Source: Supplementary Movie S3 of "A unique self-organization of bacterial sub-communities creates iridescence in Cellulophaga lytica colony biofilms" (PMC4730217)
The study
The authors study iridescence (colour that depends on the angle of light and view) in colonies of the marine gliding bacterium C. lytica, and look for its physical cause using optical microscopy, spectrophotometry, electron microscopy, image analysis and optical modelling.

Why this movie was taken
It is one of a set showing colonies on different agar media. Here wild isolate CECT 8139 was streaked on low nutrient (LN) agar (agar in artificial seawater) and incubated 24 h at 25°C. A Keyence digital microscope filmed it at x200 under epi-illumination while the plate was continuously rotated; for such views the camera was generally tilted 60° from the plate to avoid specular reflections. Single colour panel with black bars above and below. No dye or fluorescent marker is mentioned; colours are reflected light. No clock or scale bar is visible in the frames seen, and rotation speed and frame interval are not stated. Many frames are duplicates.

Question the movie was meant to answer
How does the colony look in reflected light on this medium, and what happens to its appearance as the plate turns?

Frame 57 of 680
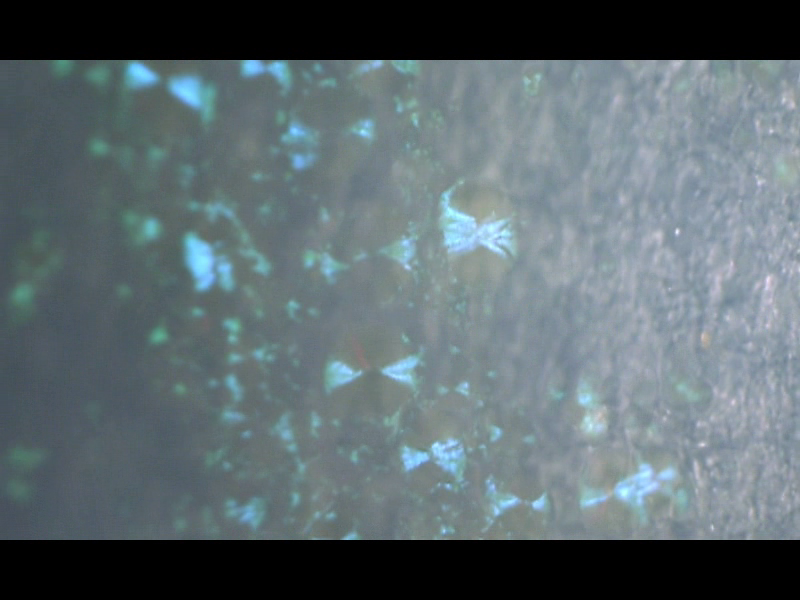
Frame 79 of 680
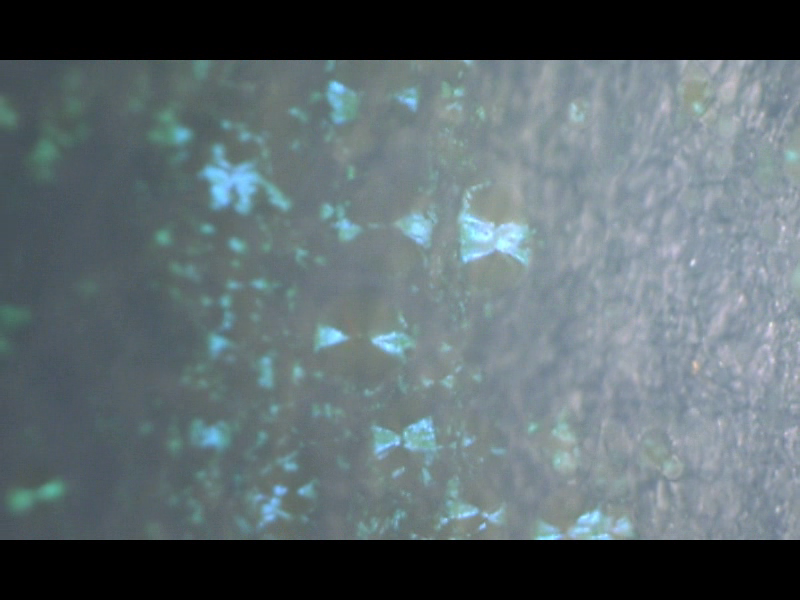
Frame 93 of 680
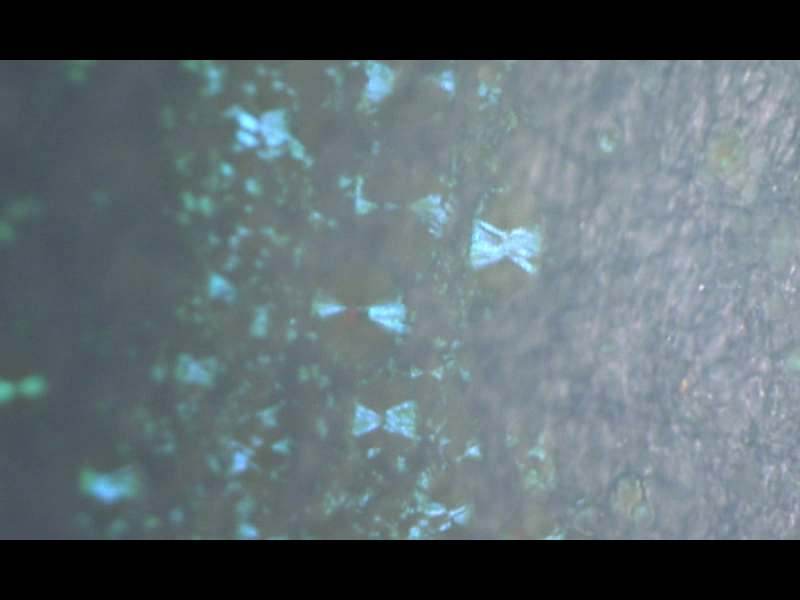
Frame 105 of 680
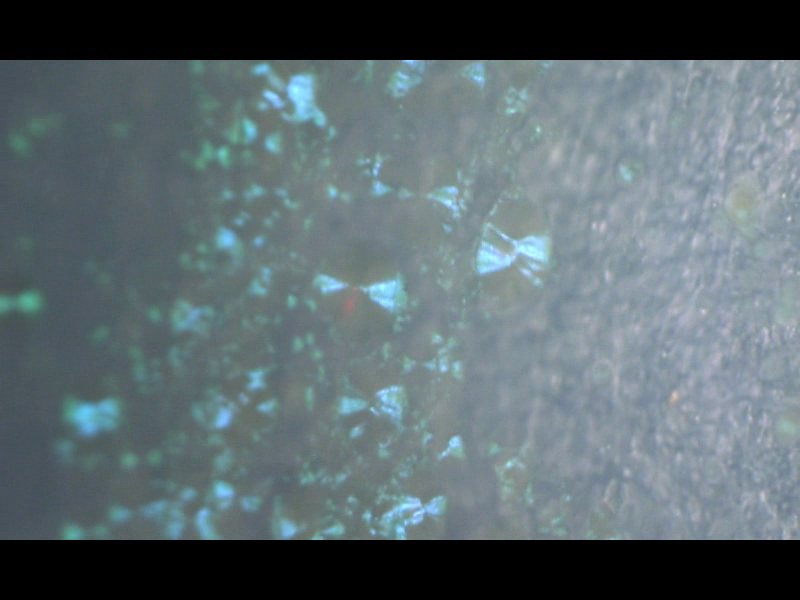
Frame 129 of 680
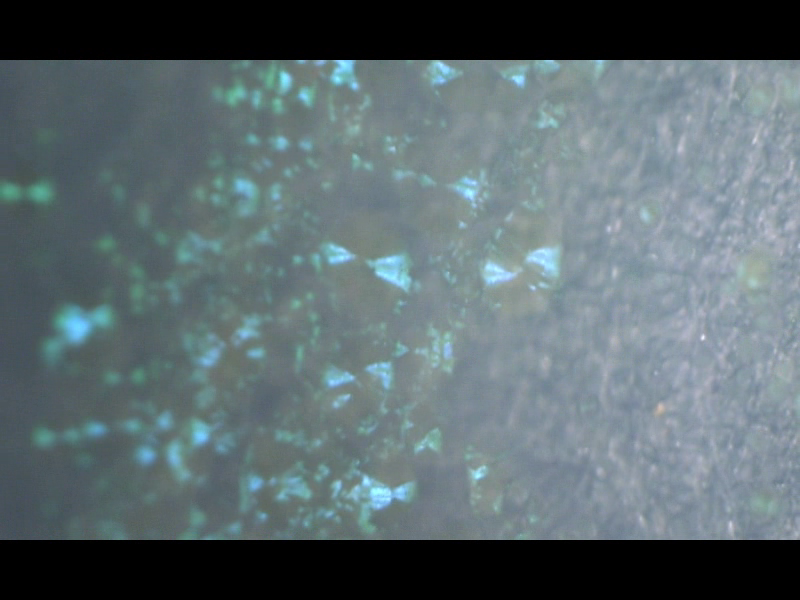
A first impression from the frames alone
The centre of each main domain lights and darkens about twice per turn, suggesting an elongated core with one alignment. Seen: the large upper domain's wedges meet near frames 57-129, separate by 167-321, meet again at 349-407 and separate from 446 onward. The clean domain has a gap at frames 1-79, closes over about 105-201, opens over 252-388, and closes again over about 427-504. The two domains are out of step, so a lighting change is unlikely. The notes attribute the gap to loose order or tilt, but a disordered centre should stay dull at every angle. Inference: the core holds roughly uniform, ordered rods that reflect twice per turn. In two-dimensional nematics a +1 centre commonly splits into two +1/2 defects with a nearly uniform strip between them. Each domain may hold such a pair, which would give it a hidden long axis fixed in the colony.

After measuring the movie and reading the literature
Some glittering bacterial discs have paired swirl centres
When a plate of an iridescent gliding bacterium is turned, the middle of its clearest bow-tie patches flashes twice per turn, and a map of when each point flashes shows that in three clear discs (of 12 bright regions scored in this one movie) the light-reflecting direction turns around two half-swirl centres joined by a uniform strip, although cells were not imaged there.

Two limits come first. Nobody has imaged cells inside these domains, so what follows maps an optical axis and infers cell direction. And no other rotation movie gave a usable test; the evidence is one turn of one colony.

Cellulophaga lytica colonies shine because rod-shaped cells pack regularly. On low-nutrient agar the shine forms bow-ties: two bright wedges on a dull disc. The first reader saw the gap between wedges open and close as the plate turns, and guessed that the centre holds parallel rods between two half-strength defects.

The observation holds in both named domains. Their central spots flash twice per turn, 172° and 175° apart, with the two domains about 50° out of step. Over 99% of pixels in each disc flash mainly twice per turn, which argues against tilted facets. The reader's frame ranges for the clean domain are somewhat early.

Because each pixel's flash angle gives a local axis, the guess can be tested. Turned back into the colony frame, each of the two maps makes one full turn round the rim, none round the core, and has two point defects. Two half-strength defects fit to 9° and 11°; one centre fits to 28° and 22°. Fitted on one half-turn and scored on the other, the pair still wins, 10° against 28-29° and 14° against 22-23°. Simulated single-centre, dead-disc and dark-bar domains did not reproduce this, and a simulated pair was recovered. The pair also explains why wedge tips shift in opposite directions and swap at each closing.

It is not general. In a census chosen by brightness alone, 5 of 12 regions turn fully round the rim, and 3 of those 5 clearly have a split core; one is ambiguous and one shows no preference. My earlier hand-picked 5 of 7 was optimistic. The clean domain also has a dim seam at its centre and a larger once-per-turn part there.

By grating optics and directional diffraction in a related species, rods would run concentrically outside and parallel to the defect line inside. Phase contrast on the same medium shows aligned cells with half-integer defects, but the colony has layers of different orientation.

The source paper shows a bow-tie with a gap without discussing it; Figs 3 and 4 show other media. Split centres are known in theory and in cells confined to discs. What remains new is finding them in an iridescent bacterial colony, spaced more tightly than the simple disc model. Cell-resolution imaging of a mapped domain would decide it.

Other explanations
1. One +1 centre with a disordered core (3%): predicts a dull core. U reaches 96; a dark-disc simulation stayed at 13-17.
2. Elongated dark bar over a single +1 field (4%): one bar size simulated gave a weak flash (14-33), winding +1 by r=8 px and separation 11 px, against 0 out to 10 px and 28-38 px. Other bar sizes not simulated. C's dark line means a partial seam may coexist with the pair.
3. Registration error or blur (1%): jittered control did not do it; half-turn maps agree to 2.7° and 4.8°.
4. Exposure, focus or field position (1%): peaks at different plate angles; weak once-per-turn term.
5. Tilted surface facets or a ridge rather than cell direction (3%): a facet should light once per turn. Twice-per-turn dominates in over 99% of pixels. C's core has a larger once-per-turn part (0.25 against 0.85), so some tilt there is likely.
6. The optical axis differs from the rod axis, or belongs to one of several layers: not excluded; LN cross-sections show layers of different orientation.

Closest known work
Nearest: PMC8767198 (opened, passages), two +1/2 defects in a disc of spindle-shaped cells, equilibrium at 0.669 R, agreeing with Duclos et al. as cited there. Same topology; differs in eukaryotic cells and wider spacing. PMC5789434 (opened, passages): theory that an enforced charge above 1/2 decays into +1/2 defects with a near-uniform centre; not biological. 
What is left as new: such pairs in domains of an iridescent bacterial colony, read without labels from flash angle, in a few domains of one movie.
PMC7276552 (opened, passages): Flavobacterium IR1, conical diffraction from aligned cell groups, random orientation at larger scale, no defects in passages read. 
PMC6180060 (opened, passages): E. coli monolayer with ±1/2 pairs and tangential edge; small growing colonies, many defects. 
PMC4730217 (opened): source. PMC10425352, PMC3531331 (opened, keyword passages): C. lytica colour, no defects found. PMC12376047 (opened, keywords): no match. 
PMC11135144, PMC11754464 (abstracts only): defects in swarming bacteria and Myxococcus.

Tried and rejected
Hand-picked domain fits (5 of 7) are replaced by the brightness-only census (3 of 12 clear), because I had chosen domains after seeing the map. The census segmentation merged or cut some domains (H merged, E scored differently), so its counts are also approximate. Movie S2 registration: first fit gave only 291°; second put the centre at the edge of the search range with closure correlation 0.45, so its map is unused. By eye S2 has speckled domes without clean bow-ties. S8: five plus and five minus defects in the first frame, three and three in the last, some adjacent and likely spurious, with a horizontal bias in places. Field-wide defect counts (37 plus, 21 minus) not interpreted. An equilibrium disc model for the spacing was rejected: it predicts 0.669 of the radius against about 0.3-0.4.

